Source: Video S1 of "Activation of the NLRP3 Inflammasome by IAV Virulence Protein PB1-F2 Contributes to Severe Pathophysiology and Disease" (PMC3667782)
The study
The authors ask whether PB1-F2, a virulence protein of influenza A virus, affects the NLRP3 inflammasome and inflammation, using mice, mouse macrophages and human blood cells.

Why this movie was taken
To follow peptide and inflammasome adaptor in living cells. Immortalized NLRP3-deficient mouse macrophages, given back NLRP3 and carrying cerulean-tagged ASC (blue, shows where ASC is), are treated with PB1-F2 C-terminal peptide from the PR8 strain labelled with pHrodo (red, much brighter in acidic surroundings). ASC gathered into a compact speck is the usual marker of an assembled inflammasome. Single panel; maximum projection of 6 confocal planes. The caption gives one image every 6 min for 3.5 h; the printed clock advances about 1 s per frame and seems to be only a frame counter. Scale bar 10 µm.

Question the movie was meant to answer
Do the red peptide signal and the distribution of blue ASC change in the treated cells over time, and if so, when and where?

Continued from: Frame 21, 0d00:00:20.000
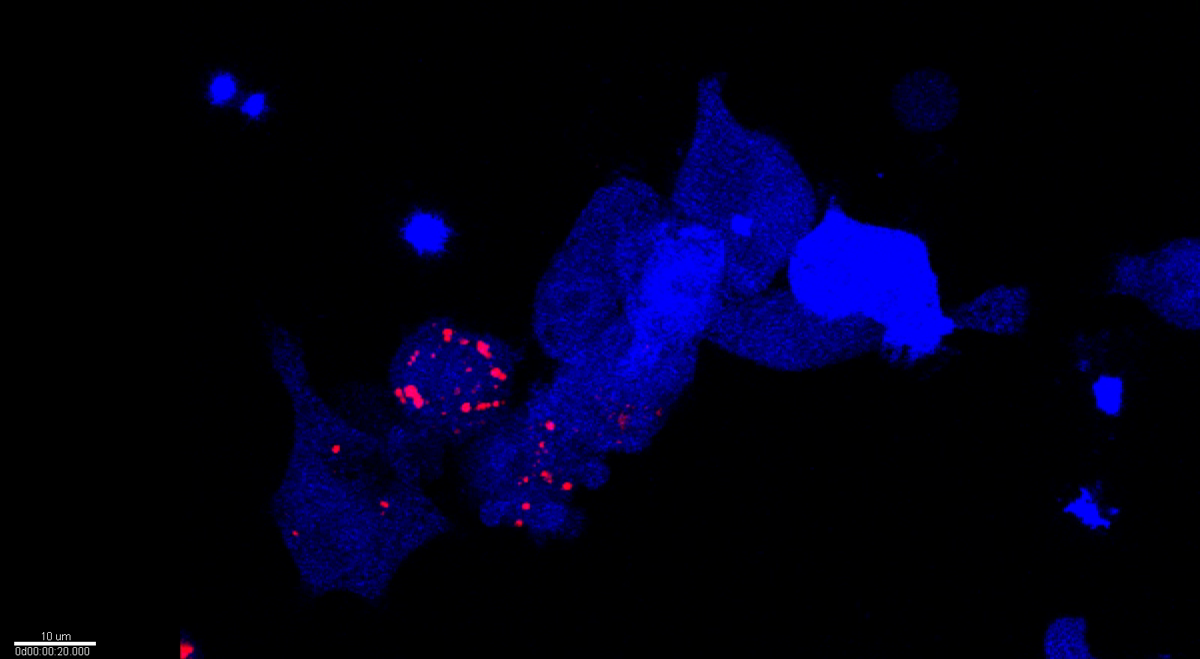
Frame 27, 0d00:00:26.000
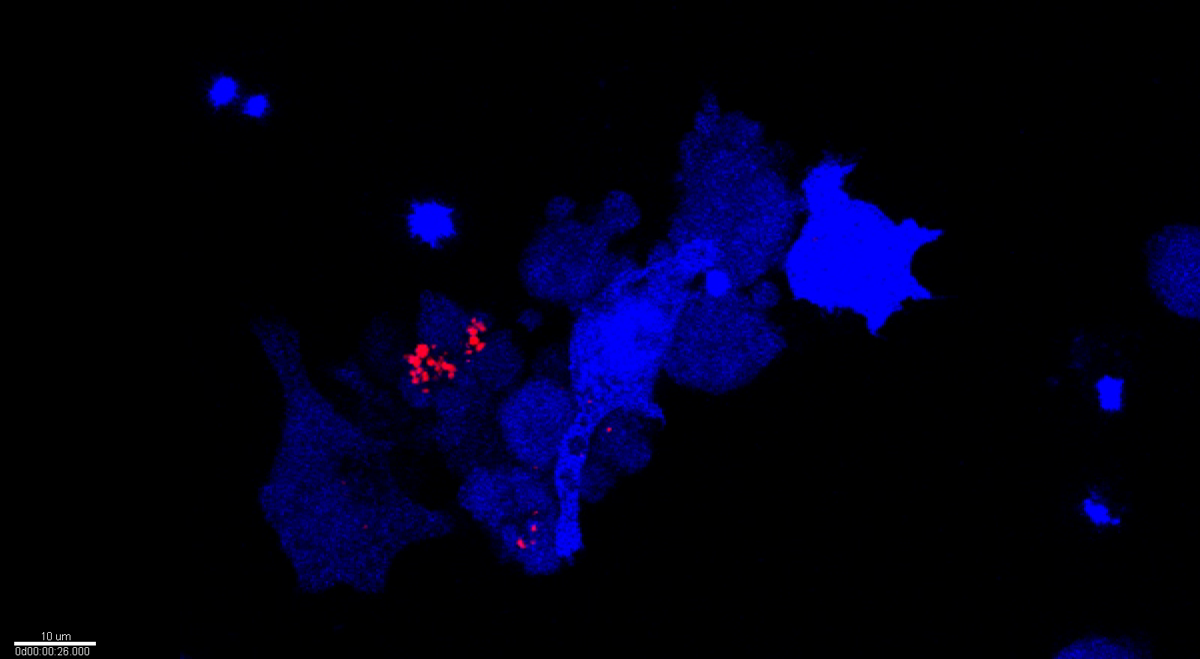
Several dim macrophages now appear to be dying without visibly assembling an inflammasome. Over about 36 min by the caption, the cell whose end was lobed breaks into rounded lobes, settling my earlier doubt in favour of blebbing over simple retraction. Later the oval cell and the heavily loaded one also become lobed, and the tall cell abruptly loses its tapered process. Their lobes retain diffuse ASC, so membranes probably remain largely sealed. That shape resembles apoptosis more than pyroptosis. In other work a PR8 PB1-F2 C-terminal peptide released mitochondrial cytochrome c through BAK/BAX, although peptide-treated mouse macrophages stained mainly as necrotic (PMC2908617), so shape alone does not settle the route; imaging stress could also contribute.

In the heavily loaded cell, pHrodo puncta go from scattered around the cell to tight clusters as it deforms, so many compartments stay acidic.

The compact ASC body now lies between cells whose diffuse pools persist, supporting a remnant over new assembly. The less bright member of the pair extends a long, vacuolated process among the lobes, perhaps probing or engulfing debris, while the brightest rounds and re-spreads. The responders' ASC bodies persist.

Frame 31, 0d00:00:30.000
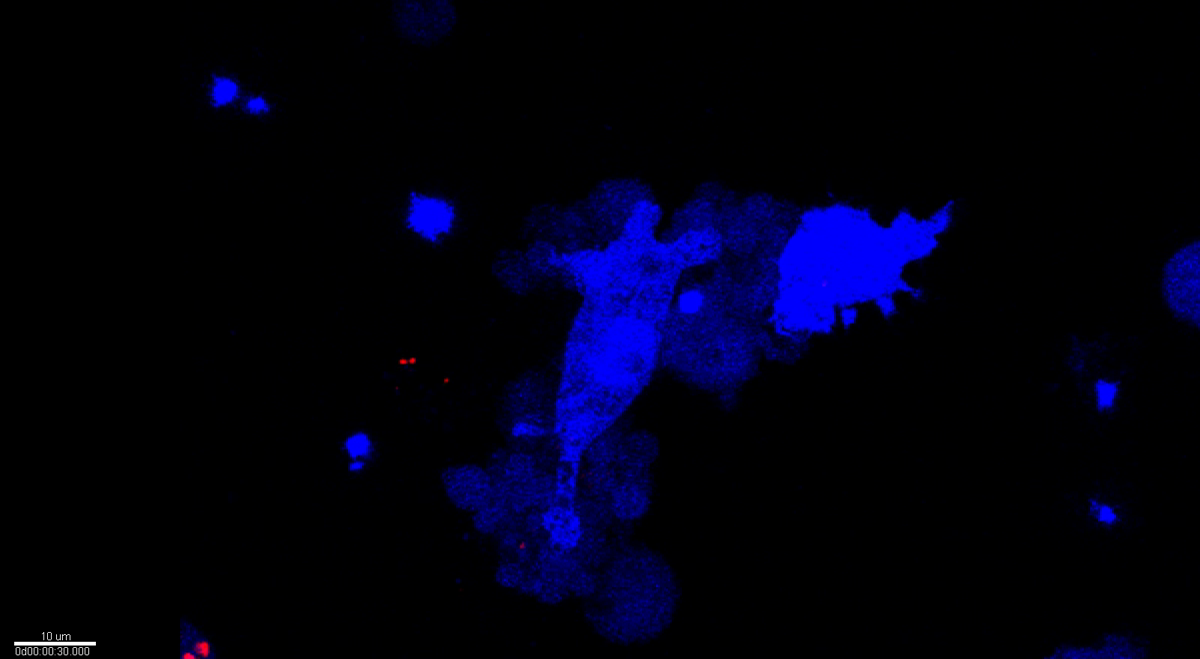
Another macrophage, the large spread cell at the cluster's outer edge, has most likely assembled its inflammasome. Over about 24 min by the caption, its margins first shrink and turn ragged. One interval later its diffuse ASC dims around a new compact body of about 3 µm, and by the next the ghost is gone while the body remains. It held only a few faint pHrodo puncta by then, although it is the peripheral cell that carried roughly twenty more than 2 h earlier and lost most of them within about 12–18 min. Visible acidified load at the moment of assembly is therefore a poor guide, but earlier exposure, or slow leakage from those compartments, could still have contributed.

The heavily loaded cell beside it instead loses its diffuse ASC with no evident speck of its own, and about twenty puncta dwindle to three. Its membrane seal, which I inferred earlier, therefore probably failed, as in secondary necrosis; detachment is an alternative. Some compartments stay acidic after its ASC fades, so lysosomal collapse follows rather than starts this loss.

The tall and oval cells break into rounded, ASC-filled lobes, extending the apoptosis-like death. Both bright cells keep remodelling protrusions, still without ASC collapse.

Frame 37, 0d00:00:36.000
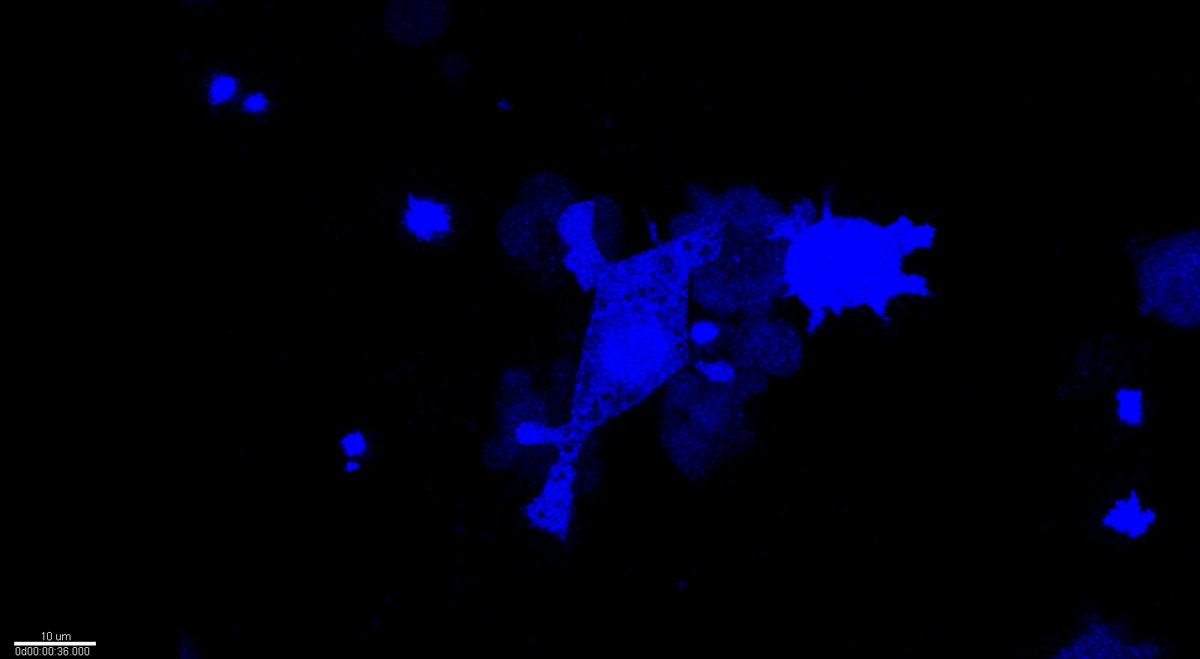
The culture is now clearing dying macrophages rather than assembling new inflammasomes. Below the lower tip of the vacuolated bright cell, a pale, rounded ASC-filled body of about 14 µm, probably a swollen dying cell, dims and then vanishes within about 18 min, as expected when a ballooned membrane fails, although detachment would look similar. The lobes around that tip go with it, leaving no speck. The lobes flanking the process higher up shrink back but stay, still holding diffuse ASC, as do those between the bright pair, which keep separating. Death is therefore staggered, with some fragments losing ASC while their neighbours remain sealed.

Nearly all visible acidified peptide is also lost: the last puncta near the lobes fade, though the loaded cell at the field edge may partly have moved out. The culture's late loss of pHrodo therefore brings no new ASC collapse.

The vacuolated cell extends processes among the lobes, one curving against a lobe as if to engulf it. The new elongated ASC structure beside the old compact body is probably such a process tip, not a speck. Both bright cells keep their ASC dispersed, whereas the responders' bodies remain stable. The older body near the second responder looks larger again, as it did at first, so reorientation or focus is likelier than growth.

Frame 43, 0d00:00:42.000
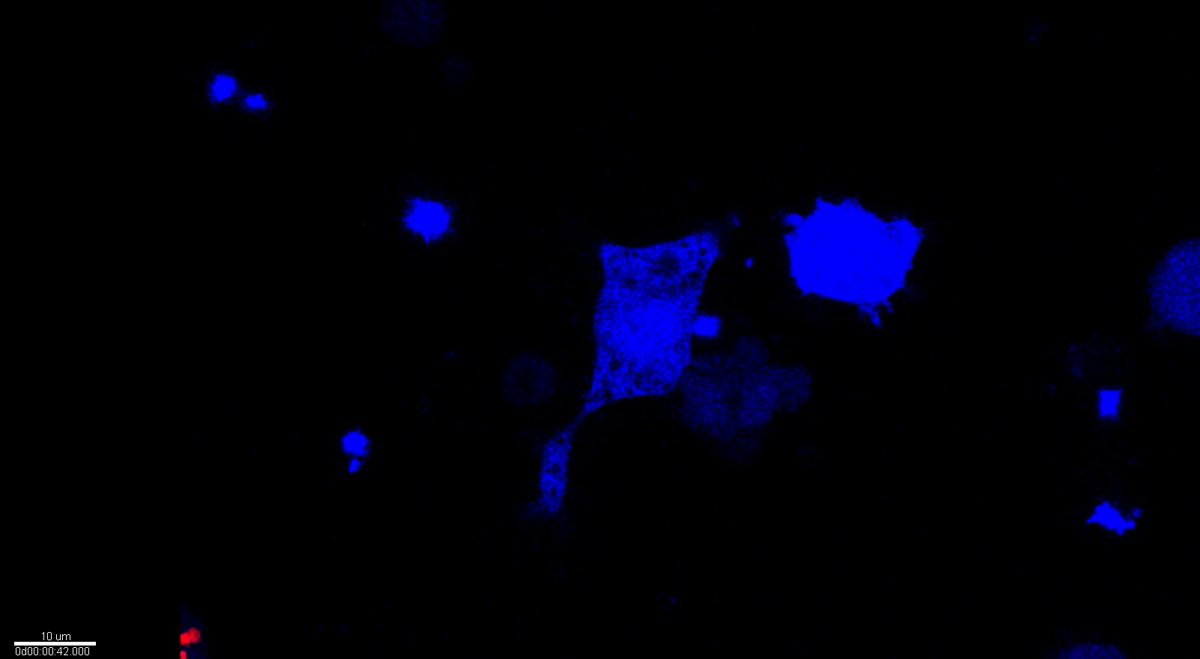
The dying macrophages continue to lose their ASC, while the two brightest survivors retract without assembling inflammasomes. Over about 36 min by the caption, the upper lobes between this pair pale and then disappear within a single interval, those near the lower process dwindle to one faint remnant, and a cluster beside the vacuolated cell keeps its diffuse ASC to the end. No compact body grows as the upper lobes go, so leakage or detachment of fragments fits better than ASC assembly. A compact ASC dot of about 1 µm, already faintly visible among the lobes, outlasts them. That is usual speck size, but the lobes held diffuse ASC alongside it, so a small fragment is equally possible.

The vacuolated cell withdraws its upper processes and thins its lower one. The elongated structure first connects to its margin, then disappears, supporting a retracting process tip. The older compact body moves with that margin, so it is probably bound to the cell or part of it, yet the diffuse pool remains.

One or two tiny pHrodo puncta flicker in this cell, suggesting slight uptake at most. Stronger puncta show only in the loaded cell cut by the field's edge, which comes and goes from view. The responders' bodies persist.

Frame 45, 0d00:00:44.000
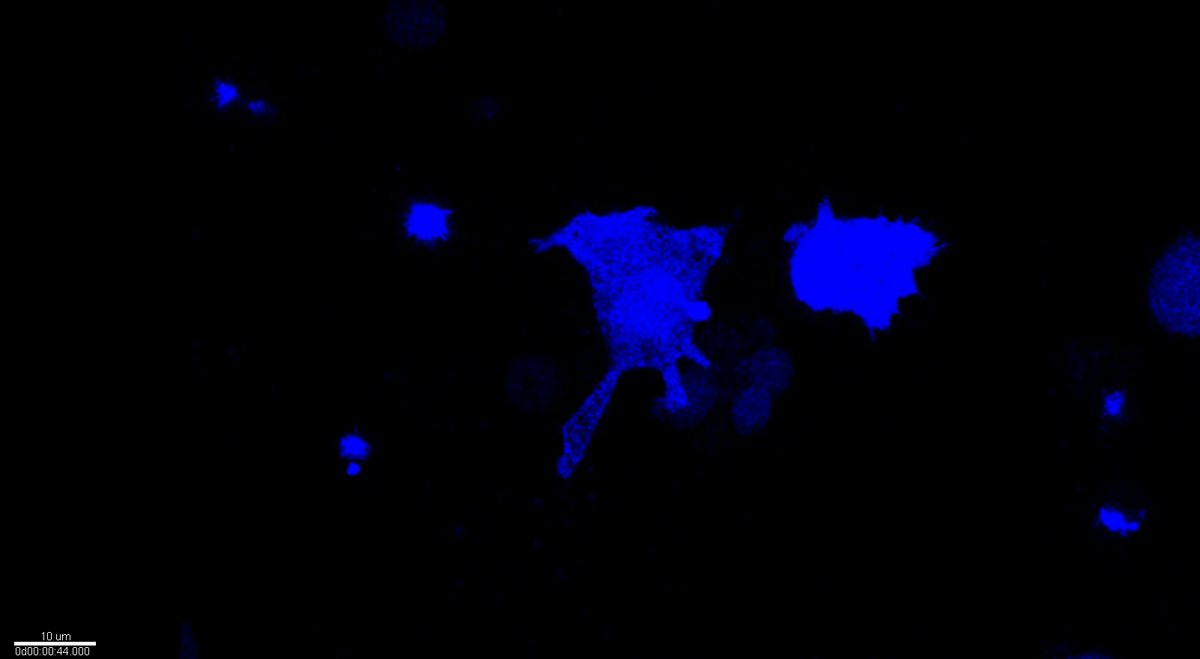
The vacuolated macrophage stops retracting and starts probing again, with its ASC still dispersed. Over about 12 min by the caption, it first raises a blunt upper protrusion around a round ASC-free hole, possibly a macropinosome forming in a ruffle. By the next interval this has become a broad, pointed lamella, and two short processes reach from its lower flank. One ends over a dim, ASC-filled lobe, which could be early efferocytosis, although a projection cannot show engulfment. The older compact body now merges with the cell's margin without depleting the diffuse pool, so attachment or uptake remains likelier than new assembly.

The dim cluster of lobes beside this cell separates into distinct bodies that retain ASC. The 1 µm dot fades from view, arguing against a stable speck, unless it left the planes. The responders' bodies remain, and because one near the field's edge dims and then recovers, the fainter signal from some of them need not mean that they are coming apart.

The brightest cell keeps ruffling without ASC collapse. The edge cell's pHrodo disappears, but it may simply have left the field.

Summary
NLRP3 nucleates ASC into a self-propagating assembly, so a whole cell's soluble ASC can collapse within one interval. Nearly all these macrophages began with dispersed ASC, and none showed acidified peptide (clock 0), but one dense ASC body already lay beside a peripheral cell. pHrodo puncta appeared by 1–2 s, peaked in total area at about 9 s and stayed high to about 16 s, as peptide reached acidic compartments.

ASC collapsed asynchronously: in an outlying cell at 3 s, one at the field's edge at 4 s, a peptide-loaded cell at 10 s, and probably a spread cell at about 28–30 s. Soluble ASC never visibly returned in these cells. Their compact bodies lasted to the end, though several became smaller or dimmer, through bleaching, focus drift or partial breakdown.

From about 20 s, other macrophages broke into lobes that kept diffuse ASC; many later lost it. pHrodo was nearly gone from this field by 32–36 s, while two bright cells stayed motile with dispersed ASC.

At 6 min per frame, the 44 intervals make 4.4 h rather than the caption's 3.5 h, so elapsed times are approximate.

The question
Yes, both signals change, but the movie answers only partly. Acidified peptide rises in many macrophages from 1–2 s to about 9 s, then falls, most sharply at 17–18 s when a heavily loaded cell disappears. Dispersed ASC becomes compact in a minority, clearest at 3, 4 and 10–11 s, with a later probable case by 30 s. The cell at 10 s shows peptide first, about 8 frames before collapse. The late one had carried about twenty puncta and lost most of them some 2 h before. In the others the load is small or the order unresolved, and several loaded cells never visibly assemble a speck.

The study's Video S2 is a wider view of the same recording, in which this field is one part. Across it, isolated compact ASC bodies rise from about 4 to roughly 17 by 9 s, while peptide signal peaks and then falls to about a fifth. With phagocytosis blocked by latrunculin A (Video S3), no pHrodo puncta appear in the 10 frames and ASC stays dispersed. Eight of this field's first ten frames already show both puncta and a collapse or its product, so the contrast supports dependence on uptake. Latrunculin also disrupts actin, however, and the movies include no untreated, control-peptide or NLRP3-deficient comparison and no death or lysosomal-damage marker, so causation by the peptide is supported but not shown.

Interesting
First, acidified peptide load did not predict assembly, and the third responder went from about twenty puncta to three in the interval after collapse began. Bulk lysosomal failure may follow assembly, while a small leak or ion flux sets the trigger. Confidence is moderate. Galectin-3 and potassium reporters, imaged every few seconds with a cathepsin inhibitor or high extracellular potassium, would establish the order.

Second, several macrophages formed ASC-filled lobes without a visible speck, suggesting an apoptosis-like death separate from ASC assembly. In other work a PR8 PB1-F2 C-terminal peptide engaged BAK/BAX, yet treated macrophages stained mainly as necrotic (PMC2908617). I am fairly confident of the shape change, less of the mechanism. Annexin V, a caspase-3 reporter and propidium iodide would identify it; peptide-free imaging controls and NLRP3-deficient cells would test its causes.

Third, a compact ASC body apparently stayed attached to, or inside, the vacuolated macrophage without depleting its diffuse ASC. In other work, released specks can seed assembly in cells that engulf them; this one may have remained outside or sealed in a phagosome. Confidence is low. Two-colour ASC donors and recipients, with a membrane dye and full z-stacks, would tell.

